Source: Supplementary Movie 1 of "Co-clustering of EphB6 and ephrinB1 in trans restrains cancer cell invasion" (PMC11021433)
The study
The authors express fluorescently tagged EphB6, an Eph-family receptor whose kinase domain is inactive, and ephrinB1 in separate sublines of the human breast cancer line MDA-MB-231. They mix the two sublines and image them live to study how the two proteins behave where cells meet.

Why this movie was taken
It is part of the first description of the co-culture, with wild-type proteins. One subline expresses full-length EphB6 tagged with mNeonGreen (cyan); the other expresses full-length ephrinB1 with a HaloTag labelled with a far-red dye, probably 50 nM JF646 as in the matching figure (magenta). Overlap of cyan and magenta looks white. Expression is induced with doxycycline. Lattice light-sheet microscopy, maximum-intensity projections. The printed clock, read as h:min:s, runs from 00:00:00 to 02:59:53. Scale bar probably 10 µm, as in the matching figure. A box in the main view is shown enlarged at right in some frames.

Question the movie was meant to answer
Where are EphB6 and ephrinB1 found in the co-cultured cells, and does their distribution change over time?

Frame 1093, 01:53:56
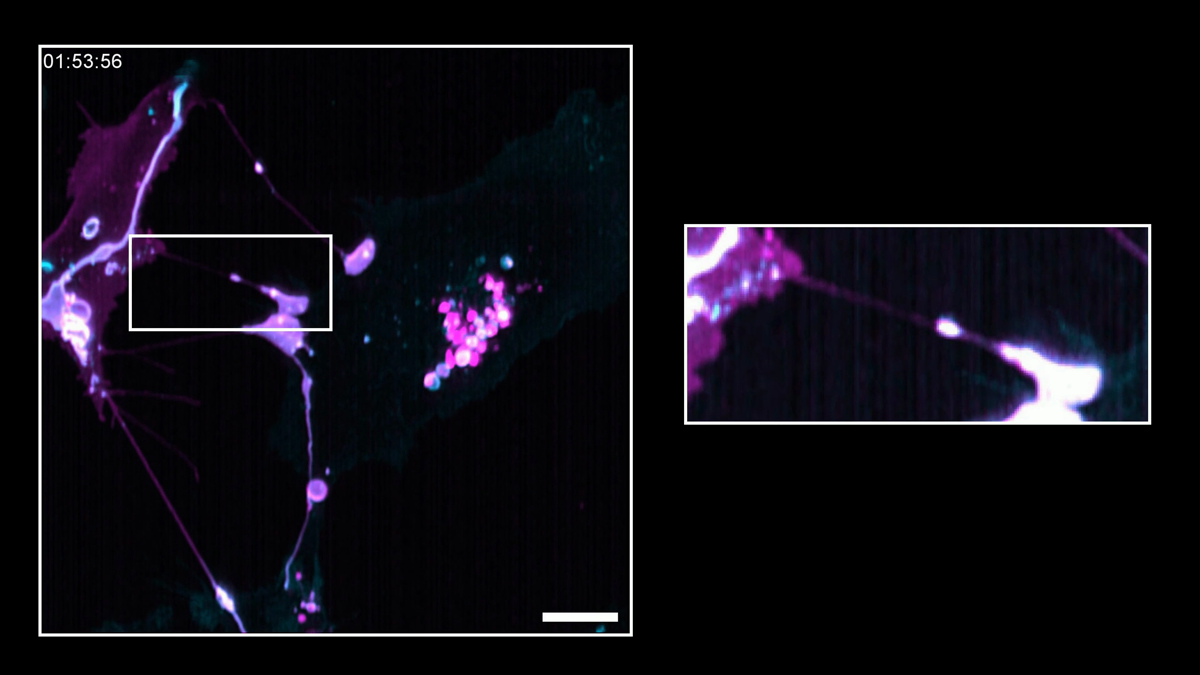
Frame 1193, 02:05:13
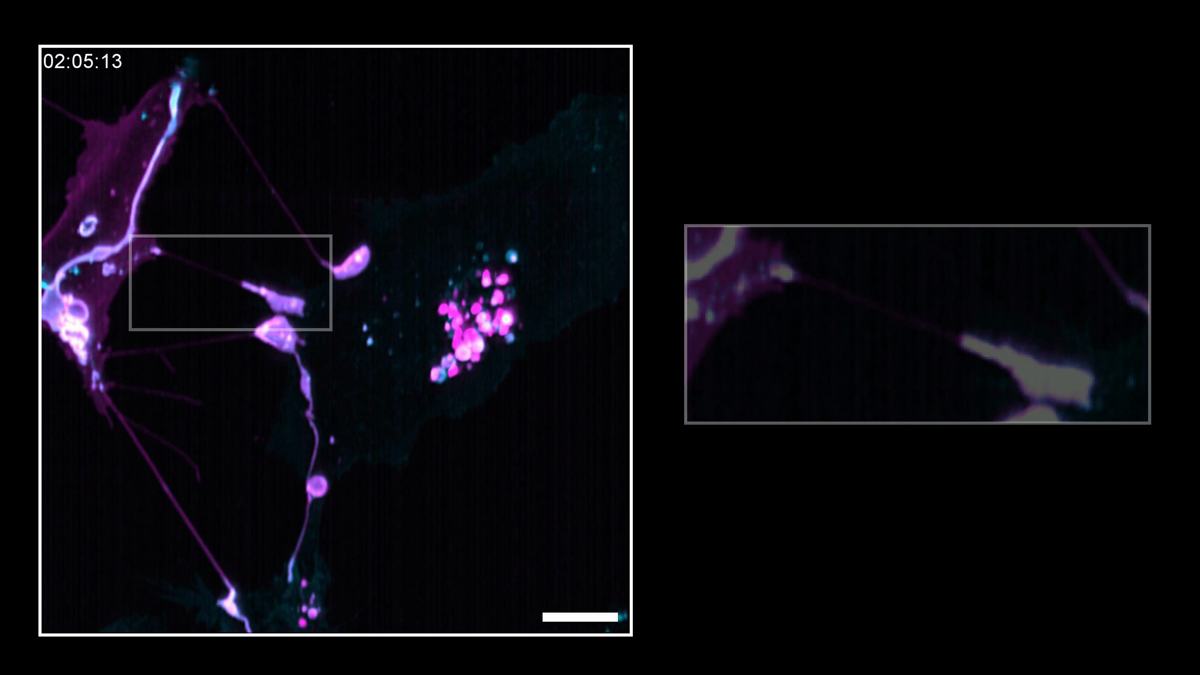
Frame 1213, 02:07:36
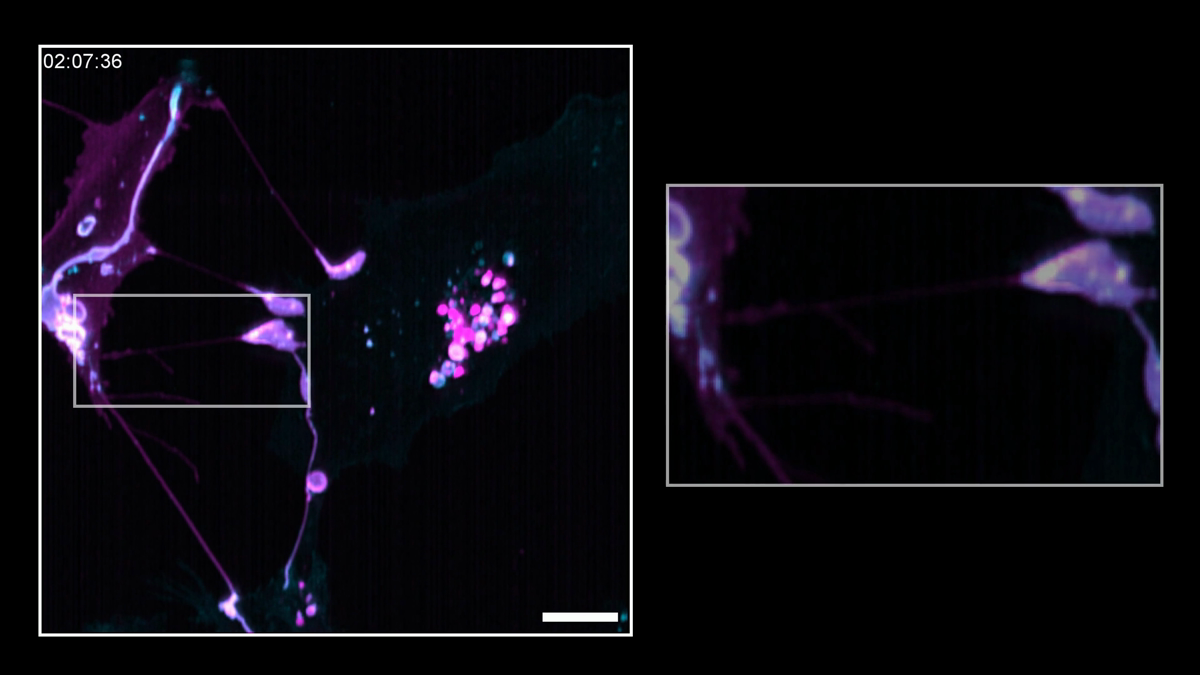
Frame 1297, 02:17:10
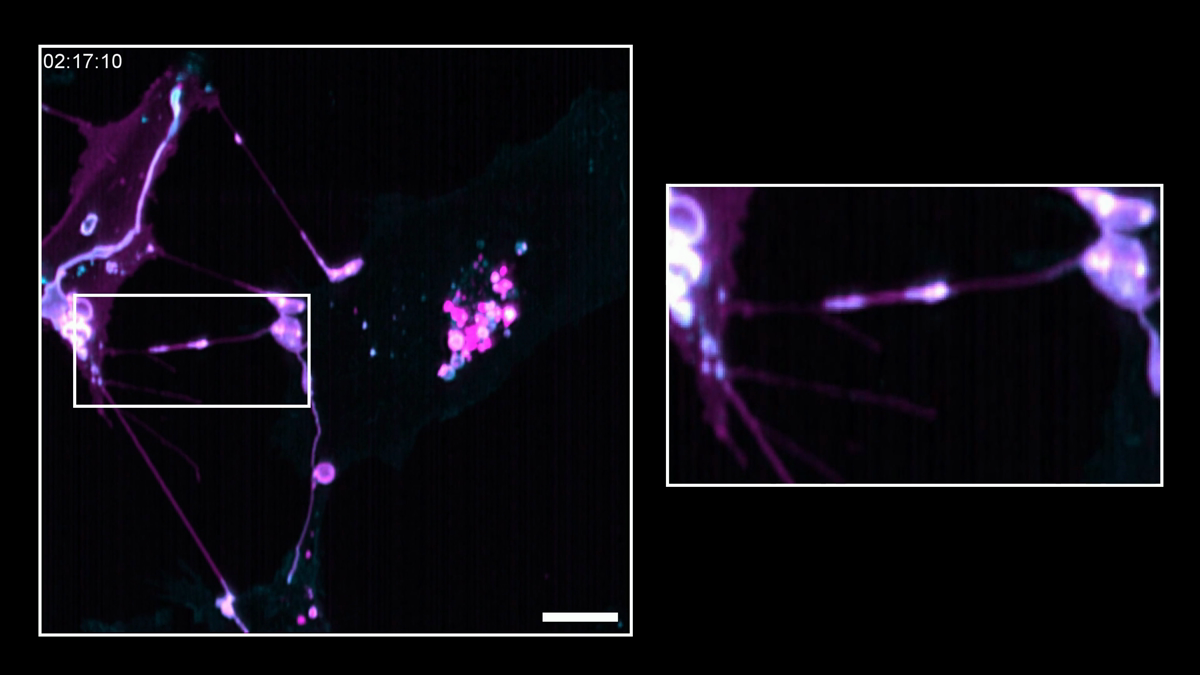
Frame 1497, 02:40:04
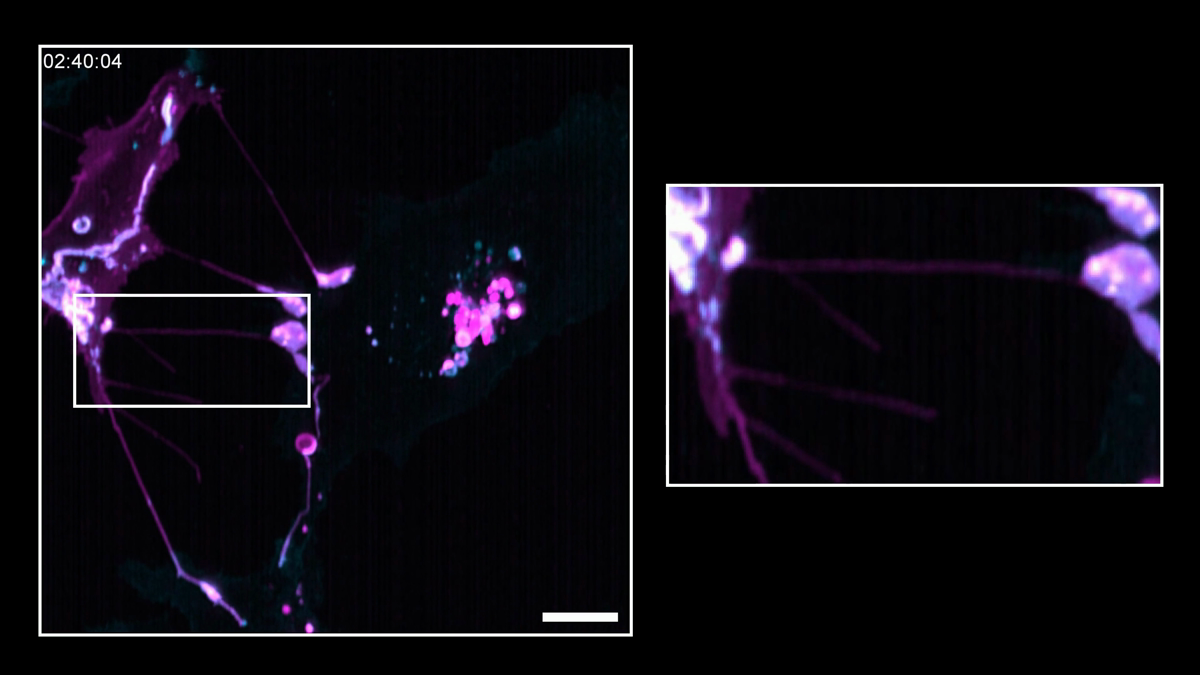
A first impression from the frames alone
Parcel release behaves like slow loading, rupture of a neck, then faster travel. Seen: the lower bulb sharpens to a cone, a tongue of complex is drawn out at about 1.1 µm/min, it splits into two packets, the neck behind fades at about 02:12-02:14, the bulb rounds up, and the packets run at about 1.7 µm/min. At about 02:28 the same bulb makes another cone but rounds up without release. Inference: pull from the ligand cell competes with cohesion of the clustered complex or its anchorage in the EphB6 cell, and release is a threshold event that can fail. The inactive kinase may matter because receptor signalling could normally aid release, but this is untested here.

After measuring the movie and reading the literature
Stretched protein parcel detaches, then moves faster
In one event a lump of bound EphB6 and ephrinB1 is drawn out from a cell, its rear part stalls while a neck thins, and it then moves about five times faster toward the other cell; of four such events where speed could be compared before and after, only this one clearly sped up as the neck faded.

Counts and missing tests come first. The sequence is real in this event, but a speed-up at neck loss is clear in only 1 of 4 events that could be compared; one is ambiguous, two go against it, and a fifth lacks a speed before release. No actin marker, force measurement, cut, drug or mutant is available, so the cause is untested.

In the event itself, the lower bulb on the EphB6 cell is drawn into a tongue at about 0.9 µm/min, quickly at first and then nearly stalling. It divides into two packets. The EphB6 signal in the neck falls from 115 to 16 grey levels between 02:12:22 and 02:14:25, and to 6 by 02:16:29. The bulb rounds up and recoils. The ephrinB1 line dims but persists, so an EphB6-rich complex parts, not the visible tether. The rear packet, next to the neck, creeps at 0.38 µm/min and then runs at 2.15 from frame 1276. A second cone withdraws without a parcel by frame 1453. Neck restraint is a sensible reading of this event.

Several measurements oppose a simple load-and-break account. The lead packet changed speed earlier, at 1267. Both packets accelerated again after 1300 with no neck event. The front had already slowed before the neck formed. On the top tether, the second packet slowed from 2.04 to 1.17 µm/min after its neck faded, and sped up later at a fixed node. On the middle tether, neck loss left speed unchanged (0.73, then 0.81). The first top-tether packet sped up just after its neck faded and is ambiguous.

The top-tether packet and this lead packet change pace together (r 0.40-0.82 depending on smoothing, above all shifts), which suggests shared pull from the ligand cell. An earlier pair diverges strongly at one point, and this rests on one pair.

I favour flow or traction in the ephrinB1 protrusion with variable local drag. Speeds resemble published filopodial flow (PMC2518865), but that is a resemblance only. Eph/ephrin trogocytosis with scission is known (PMC6781437).

The nearest paper is the source: Fig. 1c shows these two packets and the text reports transport and uptake into ephrinB1 cells. What is left as new is the kinetics of a single release. The kinase's role is untested. Five other movies were seen only coarsely, and nothing is claimed from them.

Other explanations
1. Neck rupture sets the speed generally (0.1). For: this event (1 of 4). Ambiguous: top tether first packet, neck 25 at frame 1069, 12 at 1075, speed-up fitted at 1078 (1.57 to 3.19, delta BIC 10.5). Against: top tether second packet, neck 19 by 1234, then slows from 2.04±0.18 to 1.17±0.04, and runs 3.04±0.17 only after 1270; middle tether second packet, neck fades 1087-1093, 0.73±0.05 before and 0.81±0.05 over 1081-1110, step only at 1114. Not assessable: middle tether first packet, 1.03, 0.78, 0.87 after release, no speed before.
2. Shared change of pull in the ligand cell near frame 1267 (0.25). For: top-tether second packet and third-tether lead both fit a change at 1267; speed correlation r=0.40, 0.57, 0.82 at smoothing 1, 1.5, 2.5, above every circular shift (maxima 0.26, 0.17, 0.31). Against: one pair, smoothed tracks, few shifts; in the earlier pair the top packet surges to about 4.1 µm/min near 1087 while the middle one stays at 0.6-0.9 (r=0.56, not tested against a null).
3. Obstacle or node on the tether (0.1 for this event). For: on the top tether the second packet speeds up at the fixed node (position 158); the first speeds up about 18-25 px (2.4-3.4 µm) before it. No node seen at the speed-up point here, though node position was not mapped on this tether.
4. Active fission, e.g. dynamin or a phagocytosis-like route (0.2): no marker, untested.
5. Artefact (<0.03): stationary node rules against drift; no repeated kept frames.
6. Inactive kinase causes failed release: untested, one failed cone.

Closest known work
PMC11021433 (opened, passages and Figs 1-3): nearest; same two packets and their transport and uptake. What is left: draw-out, neck loss, rear-packet speed step, recoil, withdrawn cone, measured in 1 event.
PMC2518865 (opened, passages): virus particles carried along filopodia at 2.2±0.8 µm/min, with actin flow shown by markers and drugs. Same: direction to cell body, similar speed. Differs: cargo not held by a second cell.
PMC6781437 (opened, passages): Eph/ephrin trogocytosis in both directions, vesicles pinched off from clusters, Gulp1, Tiam2, dynamin; discusses delayed scission. Same: parcel parts from an Eph/ephrin cluster and enters a cell. Differs: no speed step on a long tether in passages read.
Abstract only: PMC5836524 (clathrin/Eps15R trans-endocytosis of EphB2-ephrinB1), PMC5576516 (pulling coated tubes until they cut), PMC6689027 (filopodia pulling and myosin IIA).

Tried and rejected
General neck-release rule: rejected, 1 of 4 clear. Single average speed: hides the late step. First front tracker jumped to the cell edge, replaced. First track of the middle-tether first packet followed the remnant moving back, redone, leaving no speed before release. Neck loss times on other tethers are minima within 120 px right of the packet and are good to a few frames only; on the middle tether the first packet's neck values from a check are not used. Whole-tether rupture: rejected, magenta line persists. Earlier-pair correlation (r=0.56): no null, not used as support. My earlier statements that spacing stays constant and that both top-tether speed-ups coincide with the node were too strong and are corrected.

